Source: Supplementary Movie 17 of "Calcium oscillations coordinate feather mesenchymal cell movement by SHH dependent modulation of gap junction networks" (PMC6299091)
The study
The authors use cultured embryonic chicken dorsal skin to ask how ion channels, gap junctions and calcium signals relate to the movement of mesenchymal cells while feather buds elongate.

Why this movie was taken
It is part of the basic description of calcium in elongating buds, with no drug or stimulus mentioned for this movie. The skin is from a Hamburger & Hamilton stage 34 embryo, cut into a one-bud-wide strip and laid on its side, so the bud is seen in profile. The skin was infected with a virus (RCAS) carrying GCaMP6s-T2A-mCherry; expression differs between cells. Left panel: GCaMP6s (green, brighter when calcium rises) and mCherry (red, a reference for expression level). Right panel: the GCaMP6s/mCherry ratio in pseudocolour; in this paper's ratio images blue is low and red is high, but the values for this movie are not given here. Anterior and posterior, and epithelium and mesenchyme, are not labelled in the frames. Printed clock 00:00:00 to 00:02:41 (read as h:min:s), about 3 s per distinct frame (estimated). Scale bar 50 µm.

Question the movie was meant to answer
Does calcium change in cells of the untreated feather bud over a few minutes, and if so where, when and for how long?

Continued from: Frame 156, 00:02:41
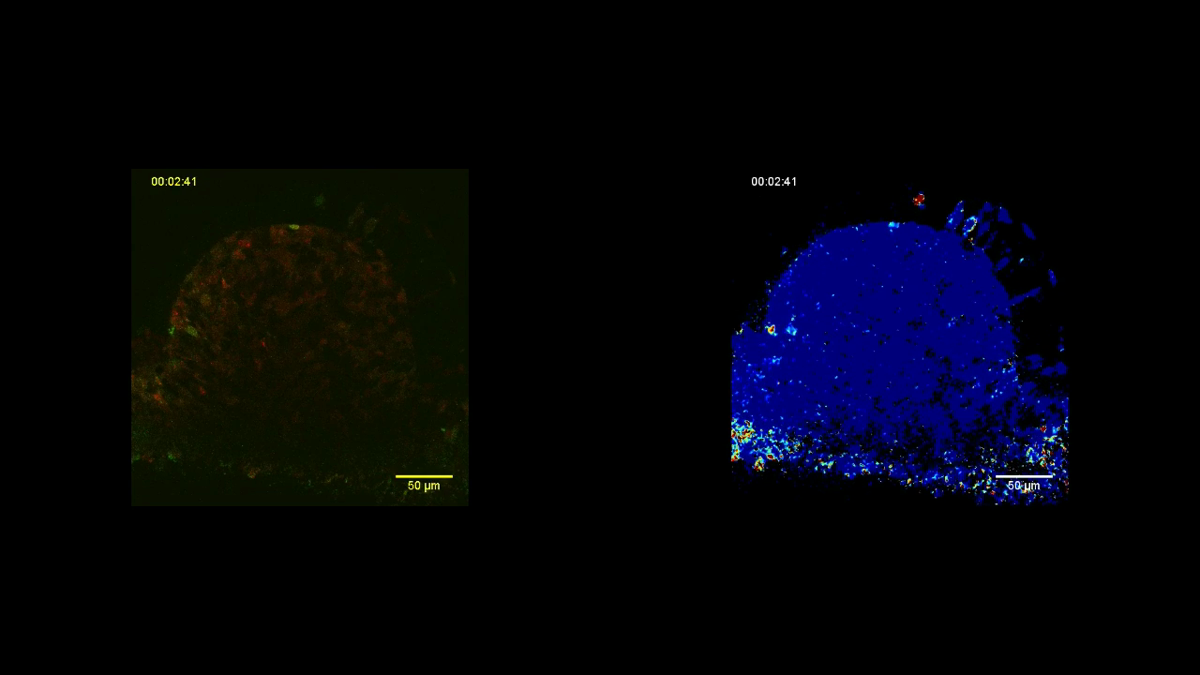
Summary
The feather bud is a mesenchymal dome under an epithelial cap. The labelled dome here is probably mesenchyme, bordered on one side by sparsely labelled epithelial cells. Cells normally keep cytosolic calcium low by pumping, and brief release from stores or entry through channels can raise it. In this untreated bud, most cells stayed at a low GCaMP6s/mCherry ratio while scattered cells had transients. A chain of two or three core cells was already high at 0:00 and recovered in staggered order by about 0:15. A distal-core patch rose modestly from 0:31 to 0:53. One core cell switched on within a frame at 1:12, held a plateau and returned to baseline by 1:44; a dimmer one, 50 µm deeper, followed from 1:22 to 1:44. Late in the movie three cells inside one flank rose in turn, and one was still raised at 2:41. Basal cells fired repeatedly, mostly for 10–20 s, while a flank spot stayed high. Pumps probably ended each transient, but neither calcium source nor coupling was tested, and no front crossed the tissue between sites.

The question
Partly answered. Calcium does change without added stimulus: the core chain is high at 0:00 and quiet at 0:41; a distal-core patch and a basal cell are raised at 0:41; a single core cell is high at 1:22 and low at 2:06; basal cells are high at 2:06; and a cell inside the flank is raised at 2:41. Most events last about 10–30 s, some longer. Activity is sporadic and local, with no bud-wide wave at 3 s sampling in this plane. Position suggests active cells in the mesenchyme and at least one in the epithelium, but no layer marker proves this, and the anterior–posterior axis is unlabelled. Gap-junction coupling has been shown in early feather skin by dye transfer (PMC11161087), but is not tested here. One bud over less than three minutes cannot establish frequency, coupling or a role in movement, and slower changes need longer recordings.

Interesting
First, basal cells fire repeatedly. One site is raised around 0:41, 1:12–1:28 and 2:00–2:19 in the same place to within a few micrometres, with onsets about 35–50 s apart. Another fires near 0:30, 1:06 and 2:12, then again around 2:30. Each is probably one repeating cell. Confidence is moderate, because the region is dim. Longer recordings with nuclear tracking, then store depletion or channel block, would test this.

Second, transients differ: the core cell at 1:12 rises abruptly to saturation, whereas a rounded flank cell gains GCaMP6s slowly for about a minute to a peak near 2:19. Its neighbour, 10 µm away, then switches on within one frame at 2:22. Different calcium sources are possible, and the neighbour may have been triggered or independent. GCaMP6s also falls across the core and opposite flank while it holds on this flank, with mCherry steady throughout; bleaching plus a slow regional rise could explain this. Confidence is moderate for the cell time courses and low for their cause. Faster volumetric imaging, with store release, calcium entry and gap junctions blocked separately, would help.

Third, an elongated cell outside the dome near the tip rises from 1:06 and flares again at 2:22–2:25, starting at its outer end. Its upright stance in a layer about 35 µm thick makes it probably epithelial, so the cap may have its own calcium activity. The two rises are clear; its identity is inferred from position. An epithelial marker and more even infection of that layer would test it.

